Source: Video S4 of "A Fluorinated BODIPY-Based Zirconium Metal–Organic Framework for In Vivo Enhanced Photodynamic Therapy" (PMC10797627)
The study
The authors make nanoparticles of a metal–organic framework built from a light-absorbing BODIPY dye (69-L2), bare or coated with PEG (69-L2@P) or fluorinated PEG (69-L2@F). They test them as photosensitizers, which generate reactive oxygen species under green LED light, in human triple-negative breast cancer MDA-MB-231 cells and in mice.

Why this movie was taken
It is the dark condition, without LED treatment, of a pair of live-cell recordings; the other shows light-treated cells. The text cites it for particle-treated cells, but which particle and dose are not stated here. IncuCyte imaging, one panel: cells in grey, with a red overlay. The red is probably fluorescence of the BODIPY particles, but this is not stated. The printed clock runs from 0d 0h 0m to 7d 0h 0m, 58 frames, about 3 h apart if evenly spaced. Scale bar 400 µm; field 1.75 x 1.29 mm.

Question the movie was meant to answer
How do the number, shape and movement of the cells behave over seven days without light treatment?

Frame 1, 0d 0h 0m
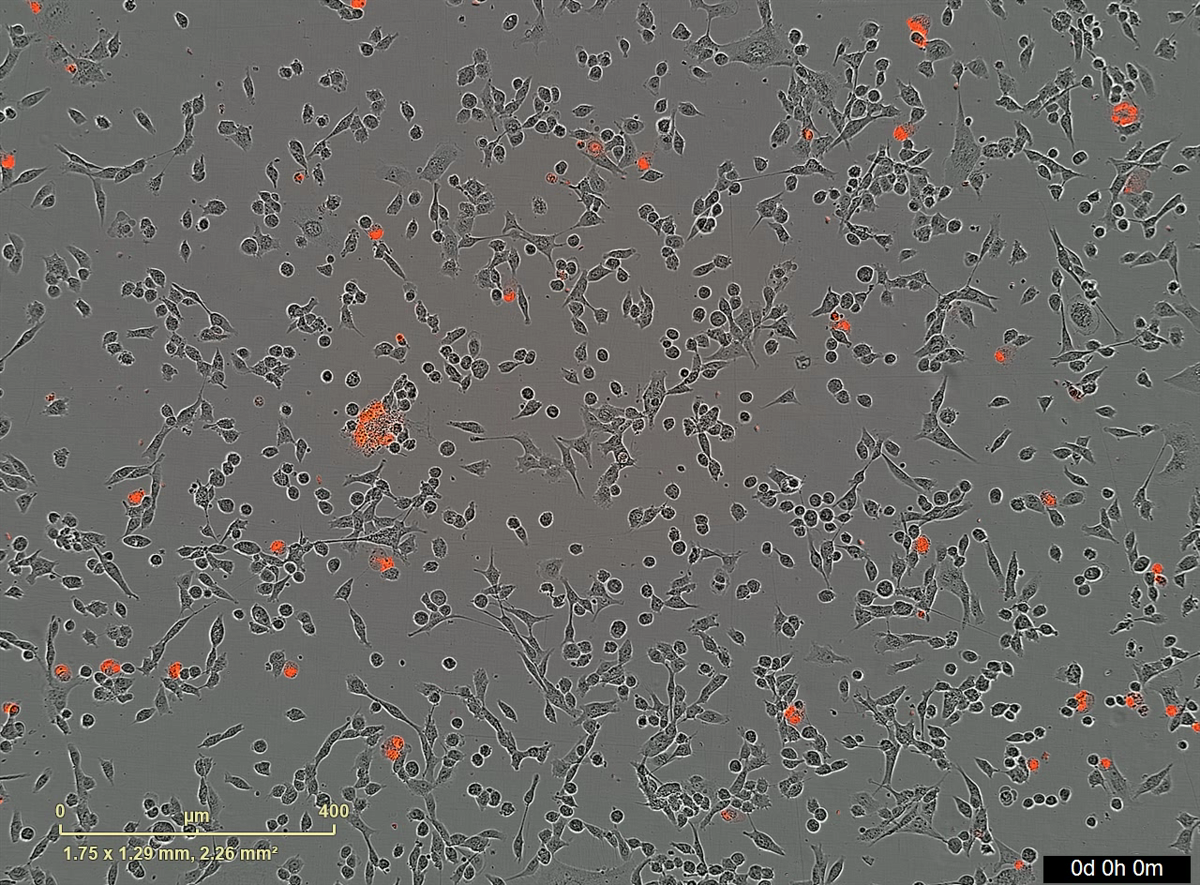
MDA-MB-231 cells are mesenchymal-like breast cancer cells: they crawl singly on actin-driven protrusions, hold one another only loosely, and round up to divide. In other work, such cells take up nanoparticles by endocytosis and concentrate them in endosomes and lysosomes. A BODIPY framework should do little there until green light excites the dye, which passes energy or electrons to oxygen and creates reactive species that damage membranes and proteins. This recording withholds the light, so it asks whether the carried particles alone slow growth, movement or survival; the dose and particle type are not stated.

At the start the population is sparse and well separated, with bare substrate available for migration and proliferation. Many cells are spread, spindle-shaped or joined by long thin processes, showing that they have adhered and polarised. Many others are compact and round, which could mean incomplete spreading, mitosis or stress; one frame cannot separate these. The overlay signal, probably particle fluorescence, marks only a minority of cells or bodies, often as granular clusters, and one large granular mass is ringed by round cells. This fits uneven uptake or particles stuck to aggregates and debris, although dead-cell labelling or autofluorescence is not excluded. Unmarked cells may hold particles below detection.

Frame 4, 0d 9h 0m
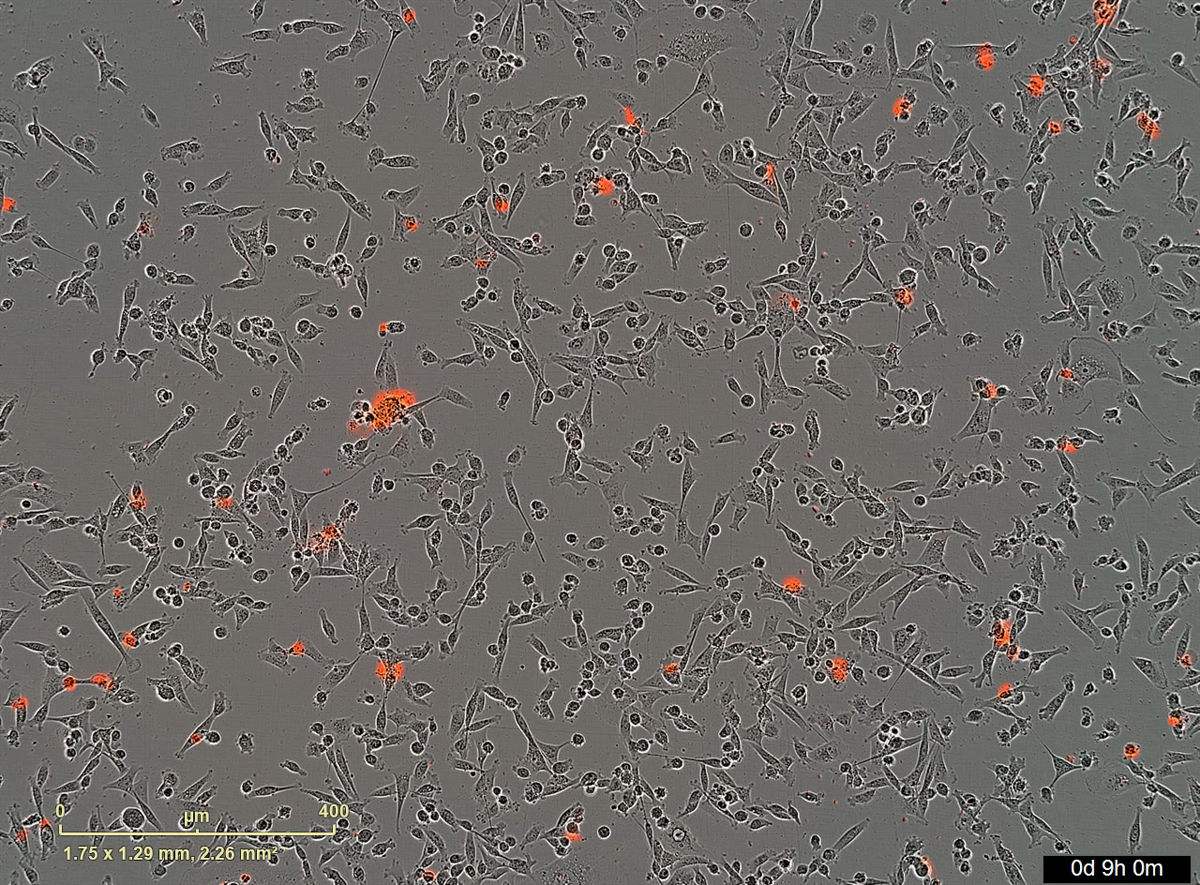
The cells are finishing attachment and taking up a migratory shape. Most of the change comes in the first 3 h, when many smooth, round cells give way to angular and spindle-shaped ones, and the round cells ringing the large marked mass largely disperse. This favours incomplete spreading, or brief rounding from handling and cooling, over mitosis or lasting stress as the main reason for the round shapes at the start. Integrins gripping the substrate and actin pushing out protrusions probably drive the spreading.

From 3 to 9 h the cells keep rearranging, too far between frames to follow most individuals, so motility persists without light. Compact clusters of rounded, rough-edged cells remain; some may be dividing, others blebbing or dying. The cells flatten and cover more substrate, but no clear rise in number shows yet, as expected within less than one doubling time (about 42 h in one count of an MDA-MB-231 subpopulation, PMC8247099; shorter values near 30 h are often assumed).

The overlay signal still marks a minority, including some spread, elongated cells, so it does not simply label dead ones. The large mass persists.

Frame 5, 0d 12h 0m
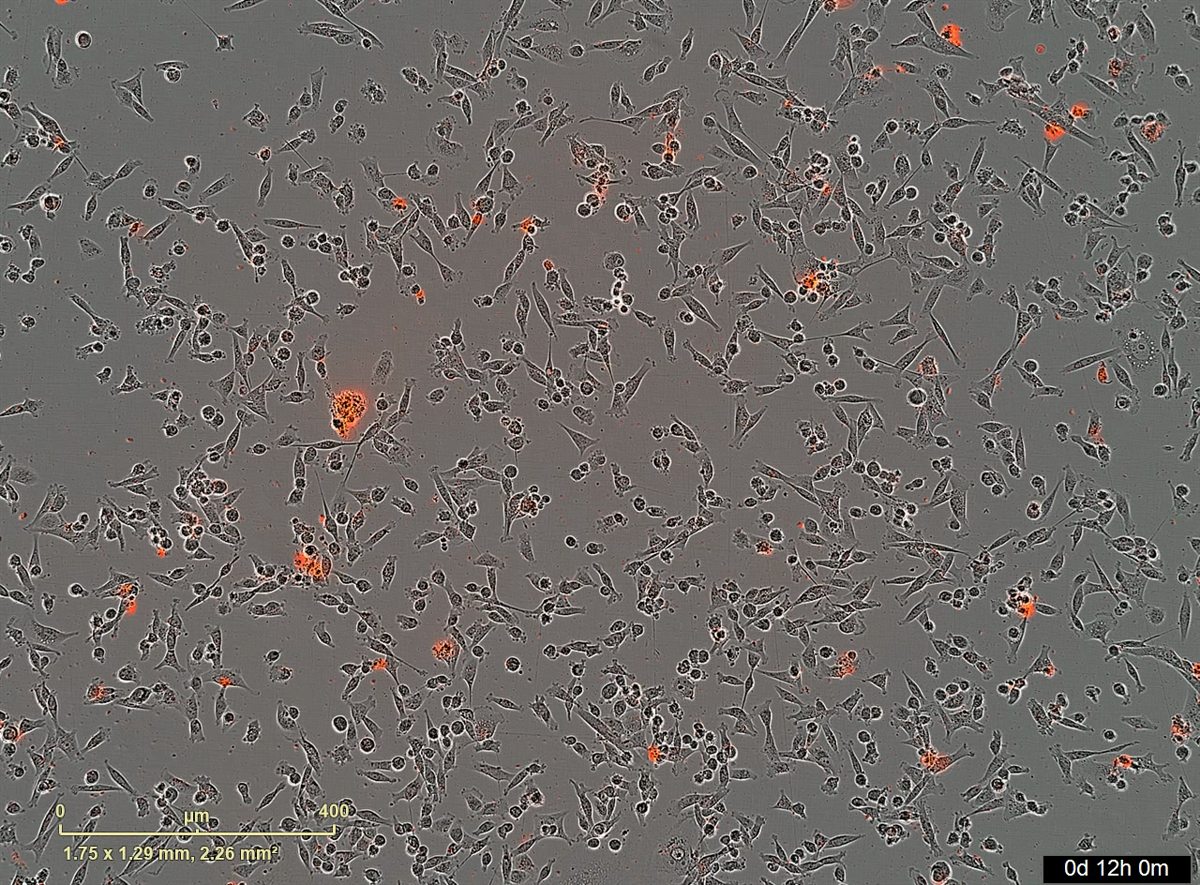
The cells are still migrating as loosely connected individuals, and 12 h without light have not visibly slowed or killed the population. Neighbours have rearranged so much in 3 h that most cannot be matched, while spindle-shaped and branched cells remain common, so adhesion and actin-driven polarity look intact. Number shows no clear change. Small groups of round cells persist, and some tight, smooth pairs could be new daughters, but no division can be followed at this spacing.

The large marked mass has probably moved about 60 µm and now looks more compact, with fewer round cells against it. The second large marked cluster shifted differently, so a simple stage shift does not explain this. Cells may be dragging a particle aggregate, or the mass may itself be a heavily loaded cell. Elsewhere, granular signal lies over several spread cells, fitting endosomal or lysosomal particles, although surface-bound clusters would look similar.

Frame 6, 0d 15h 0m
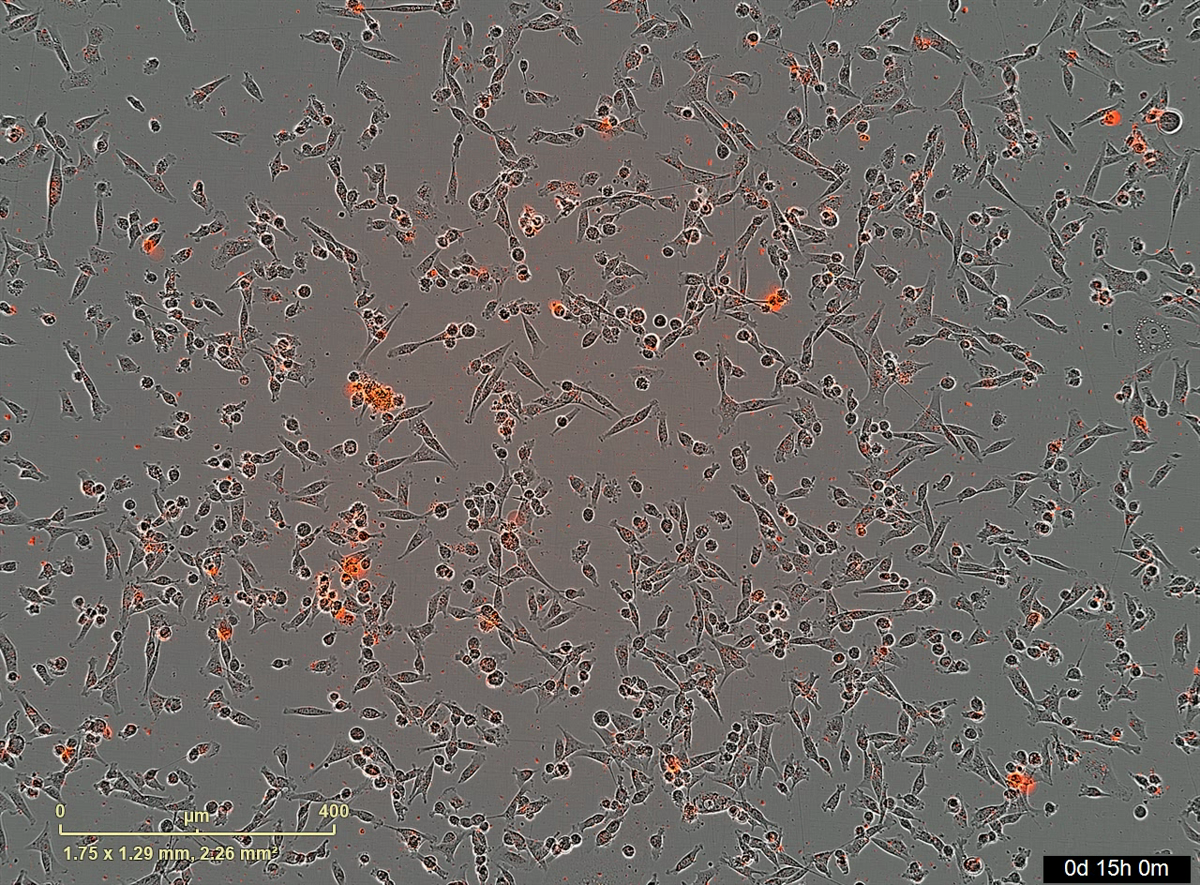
The cells are now visibly accumulating the label: fine granules appear over many spread cells, and the share of cell area carrying signal roughly doubles in 3 h, from about 2.6% to 5.3% after the local haze is discounted. Particles in the medium probably make the haze, and endocytosis of them, or transfer from clumps, could load the cells; granules bound to the surface would look the same.

The population keeps crawling and mixing in the dark: most neighbours have again changed places within 3 h, and spindle-shaped or branched cells still dominate, so actin-driven motility and adhesion persist. Round cells in pairs and small groups remain common, some perched on spread neighbours. Some are probably dividing, but the same appearance fits weak attachment or stress, and number has not clearly risen.

The large marked mass has loosened from a compact body into an irregular, elongated one roughly 80 µm long, with round cells against it again. That size and change favour a particle aggregate or multicell clump over the single loaded cell suggested earlier; contacting cells may be pulling it apart. The second marked cluster has also become more dispersed among round cells.

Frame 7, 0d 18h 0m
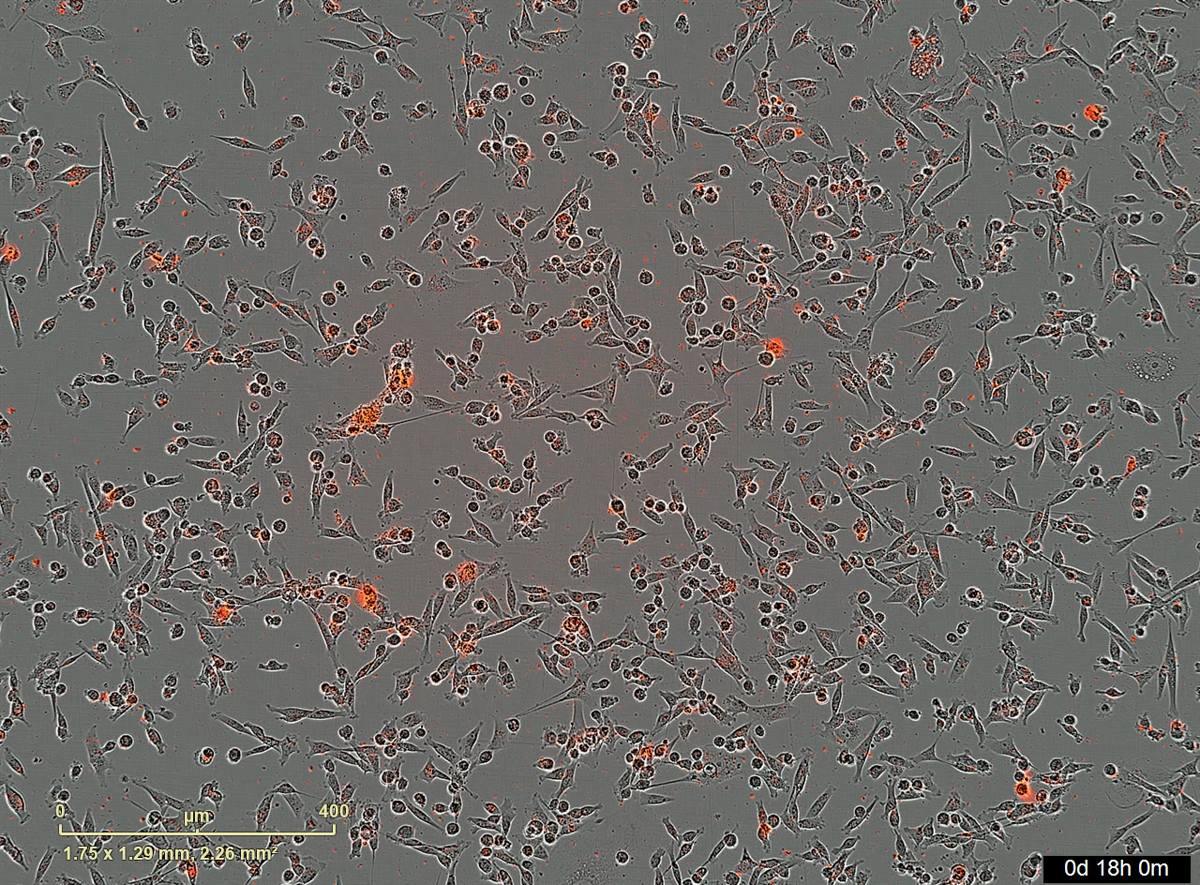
The cells go on loading quickly: fine granules now cover about 8% of the cell area, three times the share at 12 h, although the background haze has weakened. Haze therefore does not explain them, and particles held in endosomes or lysosomes become more plausible, though surface binding remains possible. Signal-bearing cells keep spindle or branched shapes, so carrying this label in the dark does not visibly prevent adhesion or polarity.

The large marked mass is being stretched into two linked parts, probably by the pull of the cells in or attached to it. It now spans about 150 µm, with rounded cells crowding one end and granular signal spread over a flattened, process-bearing region at the other, where a thin process runs out toward neighbouring cells. This strengthens the case for a multicell clump loaded or coated with particles over a purely passive aggregate. Actomyosin contraction against integrin attachments could supply the force.

Neighbours have again rearranged. Round pairs and clusters remain common, but neither a clear rise in number nor widespread death is evident.

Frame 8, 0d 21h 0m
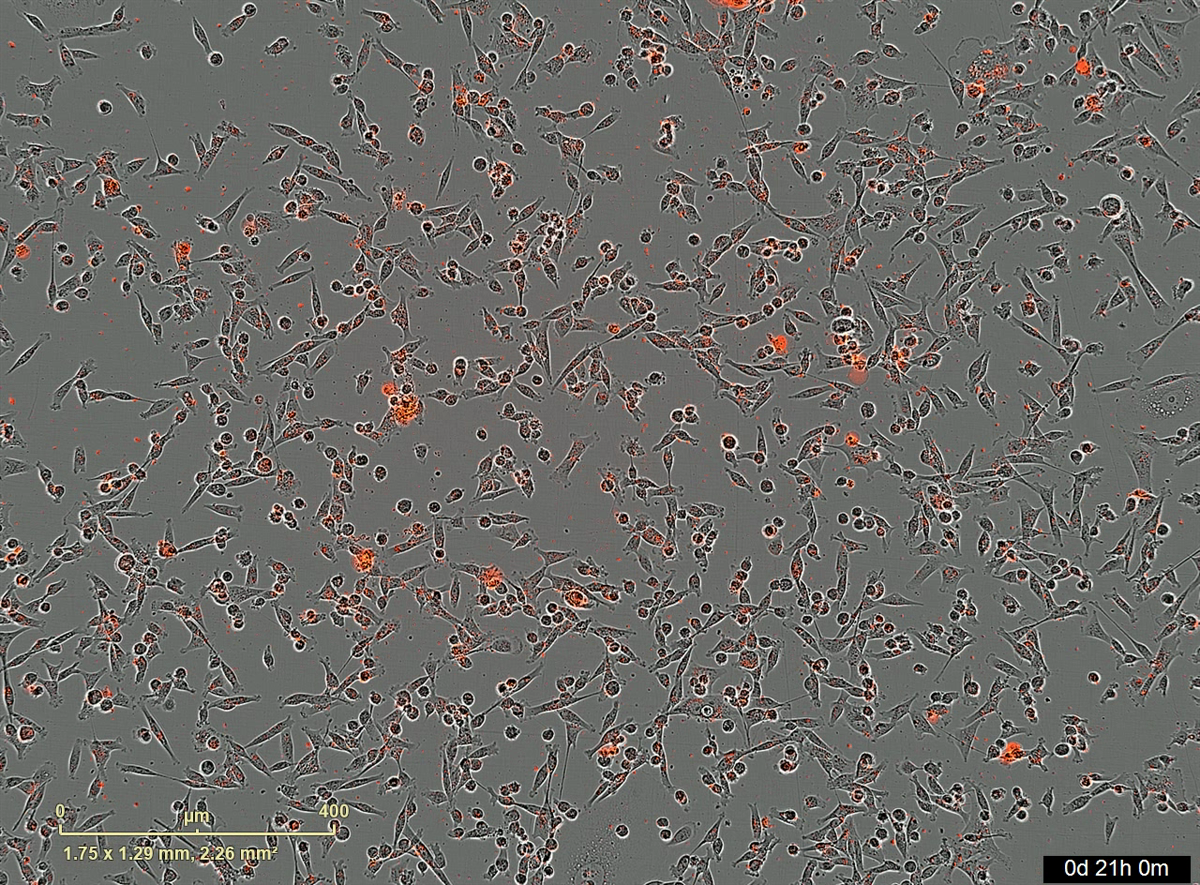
The population has grown a little by 21 h and its loading is levelling off. Cell bodies are roughly a fifth more numerous than at the start and cells cover about 40% of the substrate instead of 29%; spreading explains part of the cover, but slow division, or entry from outside the field, is the likely source of the extra bodies. Fine granules lie over about 9% of the cell area, hardly more than at 18 h, while the haze has faded further. This favours cell-associated particles drawn from the medium, without showing whether they are inside.

The stretched multicell clump has pulled back together, so its elongation at 18 h was temporary. Its signal now sits mainly in one compact, granular mass with a small marked round body beside it, together about 80 µm across, while a flattened, poorly marked skirt remains on one side and the long process toward neighbours is gone. Actomyosin contraction after one end lost its grip could explain this, though a piece may have broken away between frames. Reversible stretching favours live, adherent cells in the clump over inert aggregate.

Near one edge, a large, flat cell with vacuole-like bodies persists, possibly an unusually large or stressed cell. Elsewhere the cells still exchange neighbours and keep spindle and branched shapes, so no marked dark toxicity is evident.

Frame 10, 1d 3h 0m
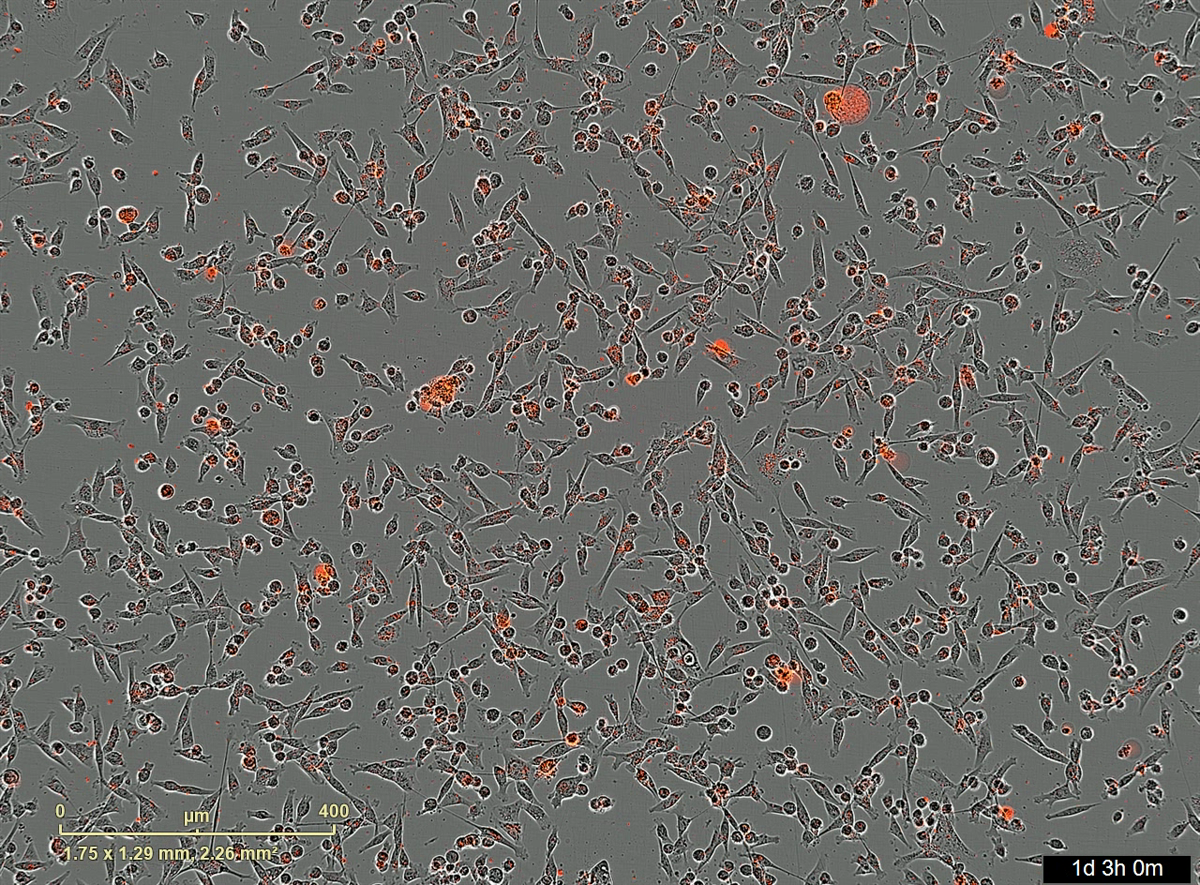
The population keeps migrating in the dark and continues its modest expansion. Spread and spindle cells now fill more of the bare substrate, especially through the centre; cell bodies are about a quarter more numerous than at the start, and most of that gain has come since 12 h. This is less than a doubling time of 30 to 42 h would give, so division is slow or partly offset by loss, and cells entering the field may contribute. Neighbours keep rearranging, and fine granules remain over many spread cells, so carrying the label still does not visibly block adhesion or polarity.

A smooth, round, granule-filled body about 65 µm wide has appeared within the last 3 h beside a smaller marked mass. It may be a heavily loaded cell swelling as its membrane or volume control fails, or a giant cell that has rounded up; a particle-coated vesicle is also possible. This is one isolated case, with no widespread death around it.

The large clump has shifted but stays compact, so it has not stretched out again.

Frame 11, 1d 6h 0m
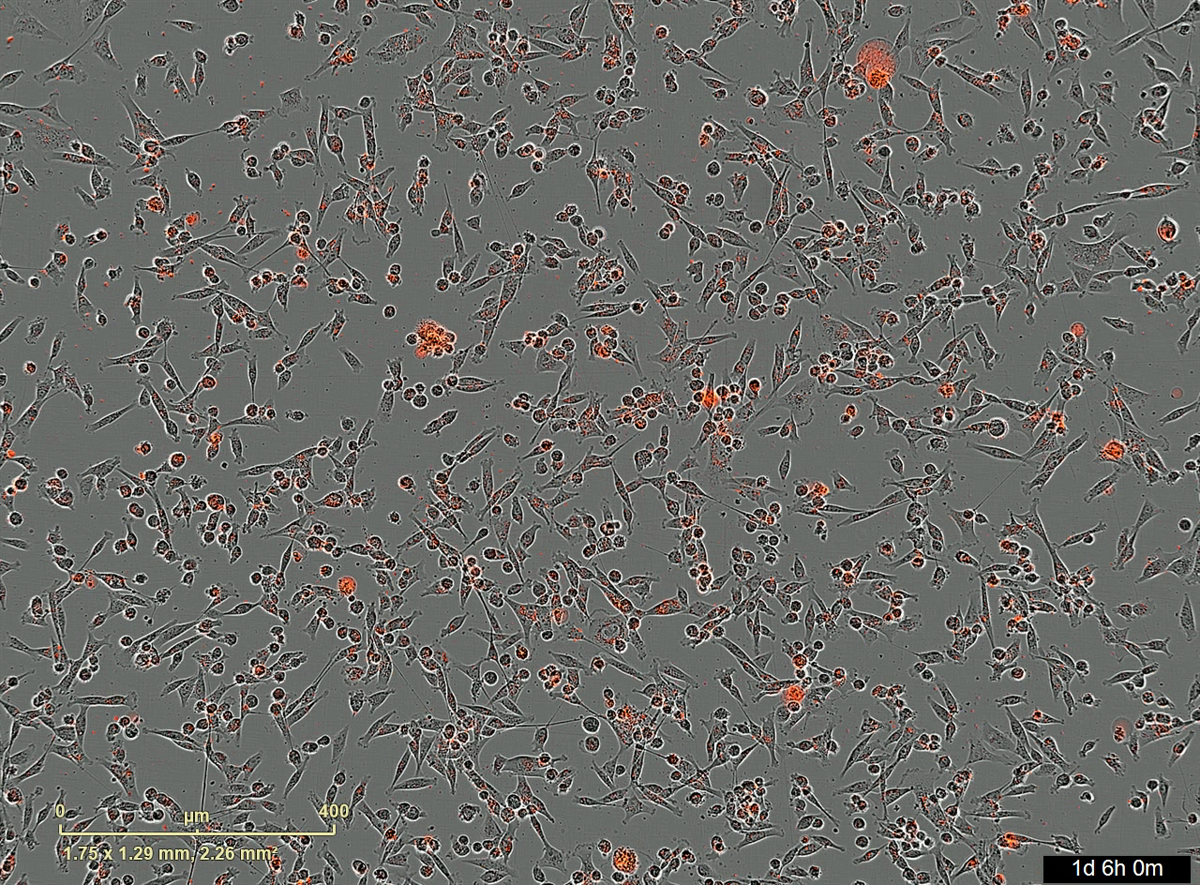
The cells keep migrating in the dark, but expansion pauses: countable cell bodies stay level over these 3 h. Neighbours have exchanged places again and bare gaps have reopened between groups, so part of the fuller centre at 1d 3h reflected cells redistributing. Round pairs and clusters remain common beside spindle cells, yet no division can be followed.

The large granule-filled body persists and lies about 75 µm away, still with a denser marked mass against its edge. Its signal is more granular, but it remains swollen and has not visibly ruptured. A swollen or giant cell, perhaps pulled along by attached neighbours, remains plausible; persistence alone does not show that it is alive.

The large clump has also shifted and tightened, with round cells bunched on one side. Near the centre, about a dozen round cells now surround a strongly marked patch, possibly the one seen on a spread cell 3 h earlier. They may be weakly attached cells sticking to a loaded cell, while granule-bearing spread cells elsewhere look unaffected.

